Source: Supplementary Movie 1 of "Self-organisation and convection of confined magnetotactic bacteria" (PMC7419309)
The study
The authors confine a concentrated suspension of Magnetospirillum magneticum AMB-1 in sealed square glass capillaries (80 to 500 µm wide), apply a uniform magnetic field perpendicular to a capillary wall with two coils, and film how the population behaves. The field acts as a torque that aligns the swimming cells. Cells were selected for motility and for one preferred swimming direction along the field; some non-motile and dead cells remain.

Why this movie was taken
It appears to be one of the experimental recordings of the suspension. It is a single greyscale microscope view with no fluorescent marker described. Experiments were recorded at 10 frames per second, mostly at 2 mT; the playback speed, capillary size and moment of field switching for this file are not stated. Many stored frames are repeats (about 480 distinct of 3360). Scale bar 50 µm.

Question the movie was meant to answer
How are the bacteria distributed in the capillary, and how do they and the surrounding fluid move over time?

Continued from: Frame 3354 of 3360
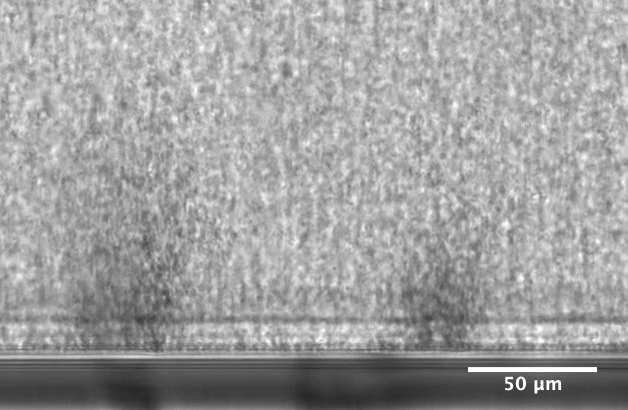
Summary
In AMB-1, magnetosome chains align the swimming cells with the field. Those reaching the wall probably stall there while their flagella keep pumping fluid outward, drawing more cells in along the glass and lifting others into plumes. Two plumes about 125 µm apart were present at frame 1 and remained at frame 3354, at least 56 s later if recorded images are 0.1 s apart. The moving grain shows the circulation: outward in both plumes (about 1 to 3 µm/s), sideways away from them above, toward the wall between them (about 2 µm/s), and along the glass into both feet (about 1 to 2 µm/s). The directions held throughout the movie.

The pattern persisted but was not steady. Against fixed marks in the glass band, both feet slid about 6 to 8 µm in the same direction, the smaller toward the larger and the larger away from it, so their spacing stayed near 125 µm. The larger plume's foot divided into two strands, about 12 µm apart near frame 1149 and 15 to 20 µm apart late on; the smaller foot gained a second strand from about frame 967. From about frame 1100 the larger plume's upper column paled by roughly 30%, and later the smaller's by about half, while the feet stayed dense or darkened. The larger plume's outward motion also slowed.

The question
The movie answers most of it. Cells are concentrated in two wall-rooted plumes, densest near their feet, with paler suspension between, and the grain runs mostly perpendicular to the wall, consistent with magnetic alignment. The crowd circulates as described. Drift along the wall crosses the field, and the plume stream opposes the direction these cells were selected to swim, so moving fluid is the likely carrier. Fluid itself was not traced, single cells could not be followed, and the speeds depend on the assumed time step; they are far below free AMB-1 swimming (about 44 µm/s, PMC11293504). Field onset and plume formation are not in this recording. Another movie of the study starts with an even suspension, gains a dark layer along one wall, breaks into many small plumes and ends with fewer, larger ones.

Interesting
First, the plumes retract toward the wall while their feet stay full. Weakening outflow would do this at the larger plume, but the smaller one's outflow did not slow, and its grain grew blurrier, so a shift in depth may contribute. I am confident of the paling, less of its cause. Recordings over minutes with oxygen and swimming speed monitored would test this.

Second, both feet slide together without approaching each other. A slow drift of the suspension along the capillary, or the collective flow itself, could move the pattern. Markers in the fluid and a wider view would separate these.

Third, the larger plume has a crisp and a hazy side, each with its own strand at the glass. It may be one foot extended in depth, or two feet exchanging cells. I am moderately sure that out-of-focus cells contribute. Focal stacks or a view through the wall would tell. Bright specks that lingered about 90 µm from the wall may sit where outward and returning streams cancel, but sticking to glass is equally plausible.

